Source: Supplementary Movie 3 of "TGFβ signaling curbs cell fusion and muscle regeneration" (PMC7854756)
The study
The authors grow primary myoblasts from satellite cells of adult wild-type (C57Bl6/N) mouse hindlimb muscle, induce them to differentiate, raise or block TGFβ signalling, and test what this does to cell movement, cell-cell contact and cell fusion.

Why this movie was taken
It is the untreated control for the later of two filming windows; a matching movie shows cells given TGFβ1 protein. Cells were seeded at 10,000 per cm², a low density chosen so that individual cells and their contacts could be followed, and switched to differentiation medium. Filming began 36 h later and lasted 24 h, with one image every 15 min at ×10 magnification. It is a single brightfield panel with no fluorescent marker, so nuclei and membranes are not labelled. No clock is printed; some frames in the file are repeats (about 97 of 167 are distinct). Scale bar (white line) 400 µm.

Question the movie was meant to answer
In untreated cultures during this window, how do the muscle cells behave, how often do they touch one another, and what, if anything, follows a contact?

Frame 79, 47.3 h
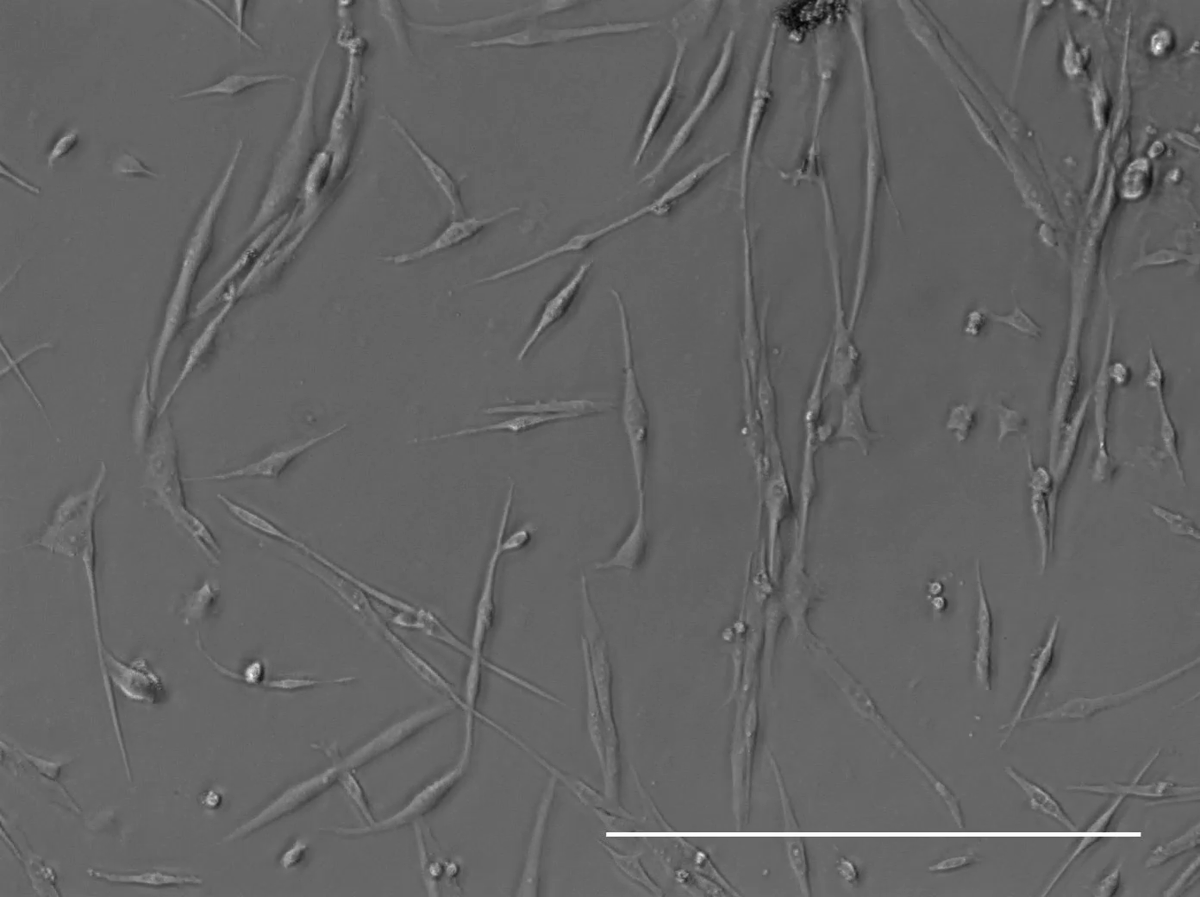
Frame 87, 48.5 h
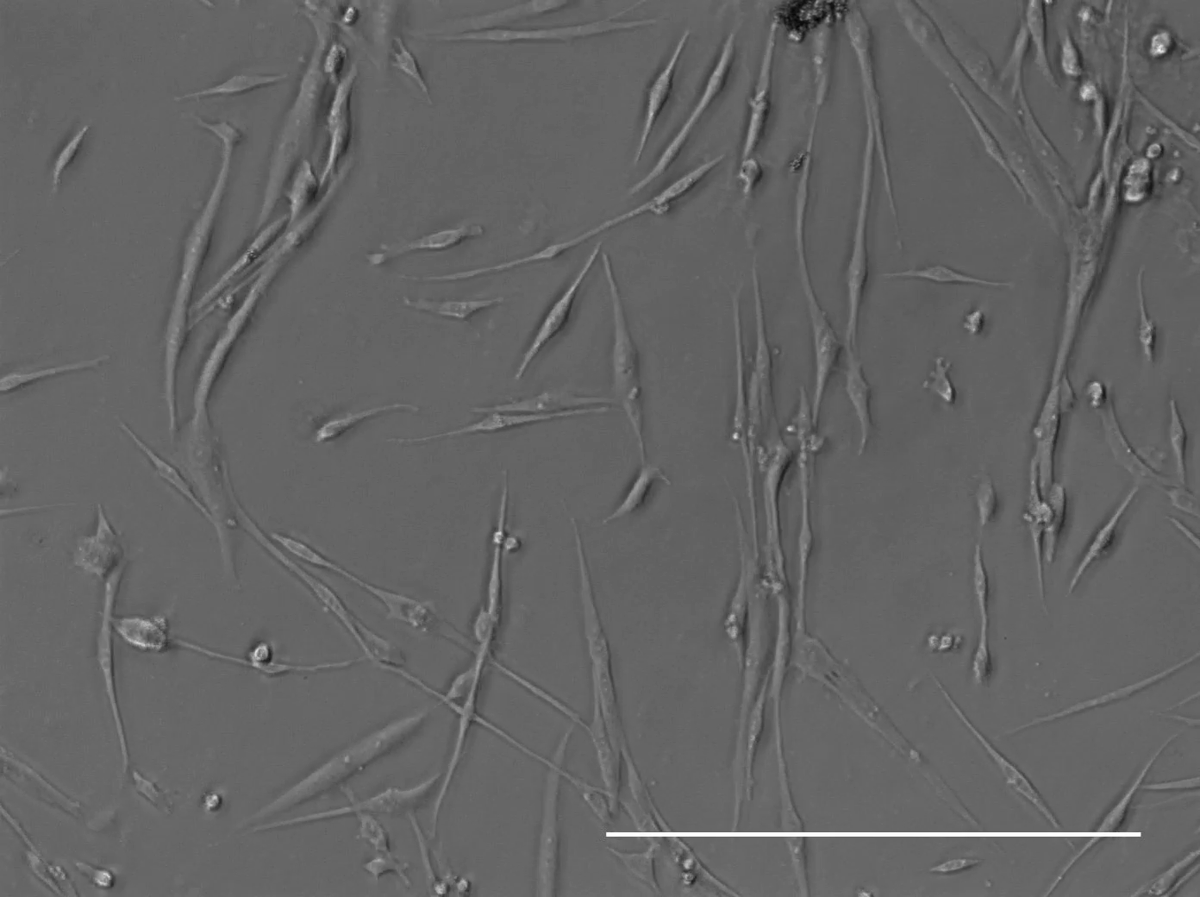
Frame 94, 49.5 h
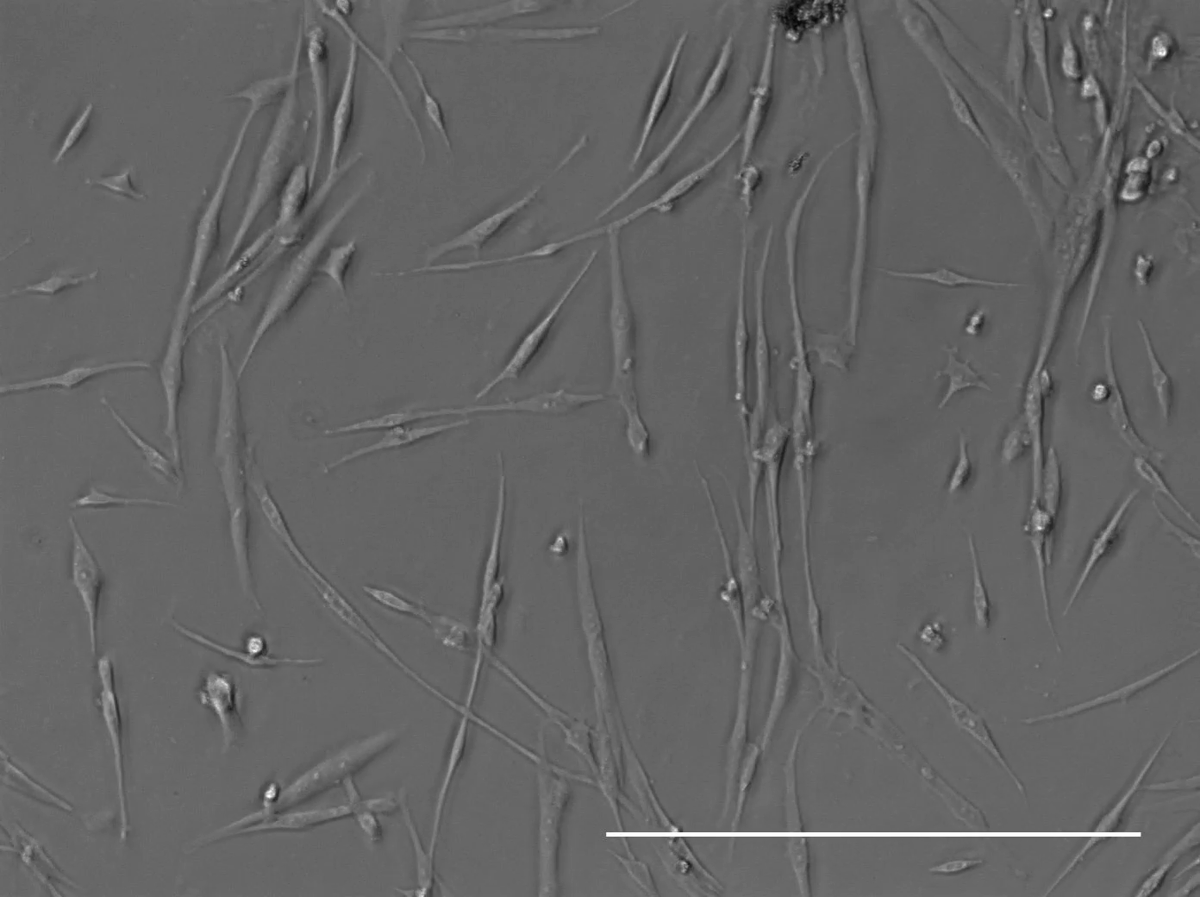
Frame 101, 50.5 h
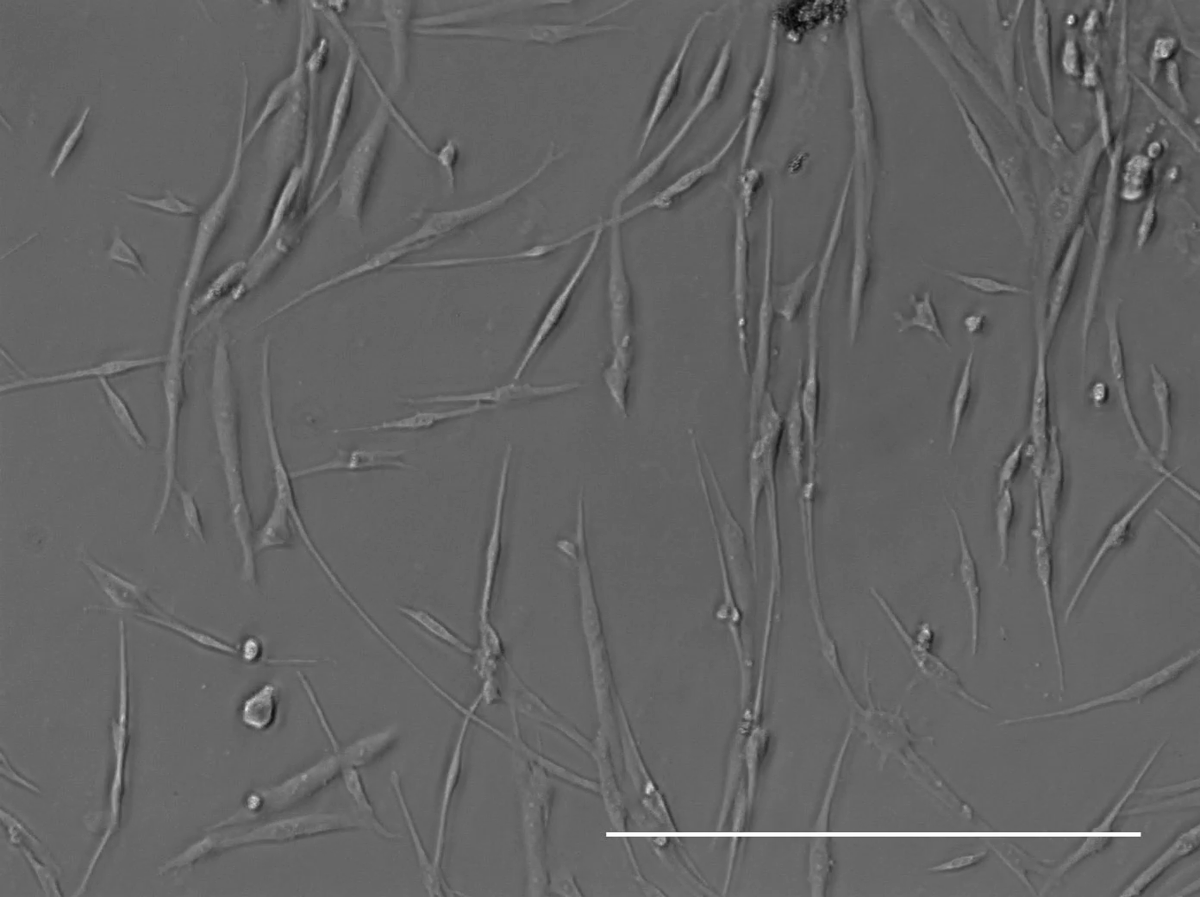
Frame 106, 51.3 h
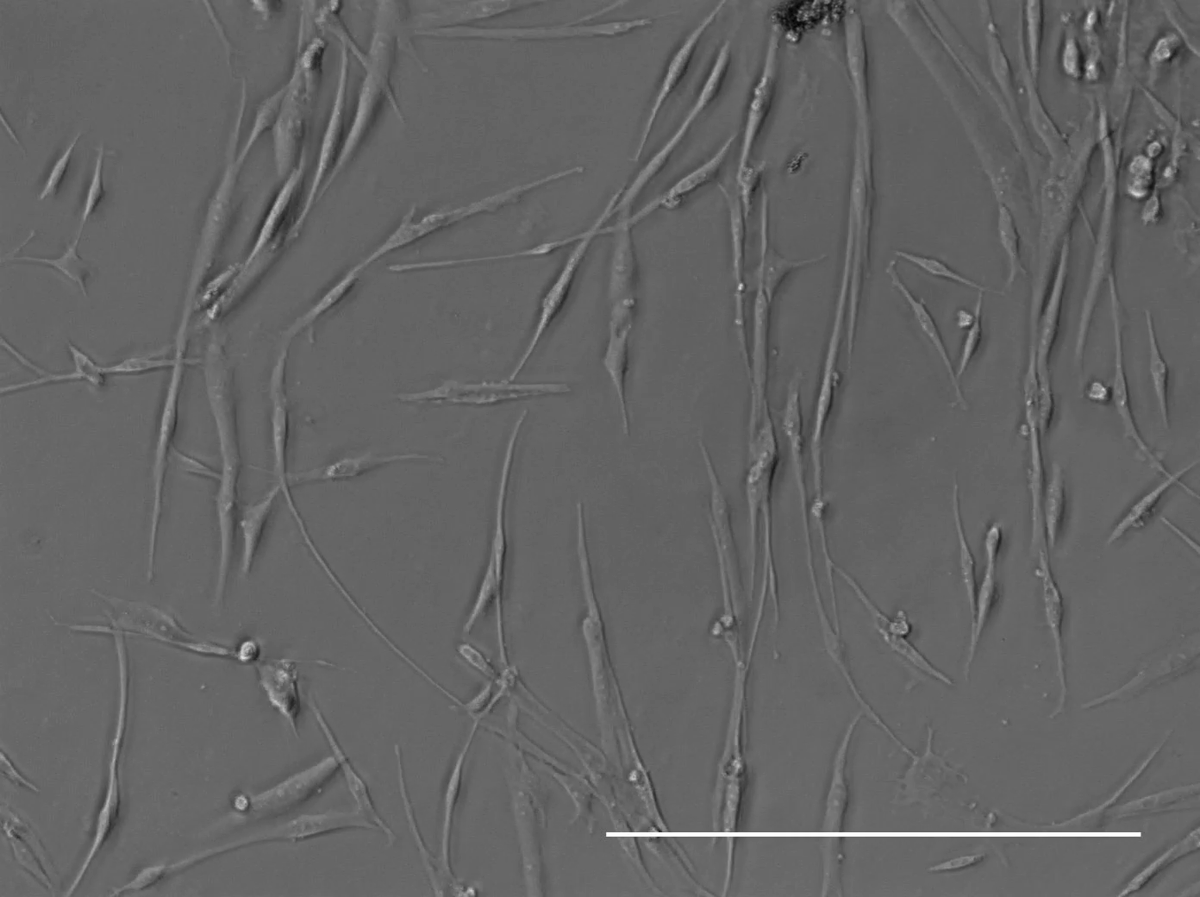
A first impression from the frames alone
The best fusion candidate may be the same cell as the late multinucleated myotube. Seen: two broad spindles lose their dividing seam from the top down between about 47.3 and 50.0 h, leaving one outline with a row of nuclei. Near the same part of the field, by 59.3 h, a pale cell about 30 µm wide holds many nucleoli along its length. The notes treat these separately. Inference: if the outline can be followed through the intervening hours, this would link a contact to a multinucleated product. I have not traced identity frame by frame, and cells crowd the area after 53 h.

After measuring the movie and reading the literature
Two muscle cells slid past, probably not fused
In the one contact examined, the line between two touching muscle cells seems to vanish because one cell slides down and away; the cell left behind already had a row of nucleus-like dots and can be followed into the late broad cell, so this contact did not visibly produce that myotube.

First, what could not be tested: the movie has no label, so mixing of cell contents cannot be scored, and nuclei cannot be counted reliably. Automated tracking and seam detection failed. The conclusion concerns one pair, read frame by frame, plus one tracked particle.

The first reader suggested that two touching spindles fuse between about 47 and 50 h, their dividing line disappearing from the top down, and that the product might be the broad pale cell near 59 h. The file has 97 distinct frames and negligible drift.

The line does vanish from the top, but it does not look like a dissolving boundary. The left cell (B) arrives from above at about 44 h, touches the tip of a broad spindle (A), then slides down A's left flank. Its rear end, free beside A at frames 68-79, keeps moving down: about y 637 at frame 79, 683 at 91, 735 at 98. B's grainy nuclear region moves with it, about 135 µm in about 5.5 h. By frames 103-110 A ends in its own blunt tip, with a separate nucleated body, taken to be B, below it. This matches the reader's own refutation criterion. Strands cross at frames 99-106, so B's identity there is the weakest link.

A's row of dots was there before B arrived. A spot count gave a mean of 17.0 before, 11.3 side by side and 13.1 after. It does not exceed the earlier count, but the rise from 11.3 to 13.1 goes slightly against my reading, and the count is noisy.

The second half of the idea fares better: A can be followed to the pale cell at frame 161. But other cells gather there. One, carrying a bright particle, climbs A's right side, from (674,828) at frame 94 to (600,649) at 140; a strand with debris joins at about 134-144. Fusion or overlap cannot be settled: boundaries fade, yet internal lines remain at frames 154-163.

Similar separations were found in two of three other movies opened, one example each; the third was seen only as stills.

The paper expects such contacts: Fig. 4f puts fusion at about 8% of control contacts, counted by hand, and Supplementary Fig. 7b shows fusion and non-fusing contact with labels. It does not describe this pair. Searches and papers opened gave nothing that makes this event new. The proposed contact-to-myotube link is not supported.

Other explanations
(a) A and B fused, and the body below A at frames 103-110 is another cell. For: crossing strands at 99-106 and the small rise in dots. Against: continuous retreat of tip and patch; ~13%.

(b) Brief partial fusion, then separation. Brightfield cannot see it; ~5%.

(c) The late pale cell has a different ancestor. For: crowding after frame 134. Against: A followed in every distinct frame, with C's particle as a fiducial beside it; ~20%.

(d) The late breadth is overlap of A, C and D rather than fusion. For: internal lines at frames 154-163. Against: boundaries fade at 132-147 and the margin is a smooth web at 140. About 50/50.

(e) Focus, drift or splice artefact. Against; ~2%.

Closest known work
Nearest: PMC7854756 (the source; opened): same cells and movie; already counts contacts that do not fuse; differs only in not tracing this pair. What is left as new: only the history of this one pair, which is not a new finding.

PMC11999735 (opened): tracks migration and fusion in live primary mouse cultures; warns that overlap of myotubes and myoblasts causes false labelling of nuclei in static images.

PMC10912675 (opened): labelled tracking of primary mouse myoblasts to fusion; not about pass-by contacts.

PMC3834319 (opened): c-MET, motility and alignment for fusion; no matching event in the passages read.

PMC8693863 (abstract only): fusion of myoblasts with nascent myotubes in primary mouse cells.

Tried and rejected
Template tracking: failed on the bright-particle control; discarded. LoG kymograph: shows the particle, only weak nucleolar traces. Ridge kymograph: did not detect a seam visible by eye, so its null is not evidence. Spot count in A before and after: run as the missing test; it shows no gain over the pre-contact count, but many marks are not nucleoli, so it cannot exclude one added nucleus. A second pale body near (600, 790) at frames 161-166 as the late cell meant: a separate nucleated cell is followed there from about frame 127, and B could not be linked to it with confidence.

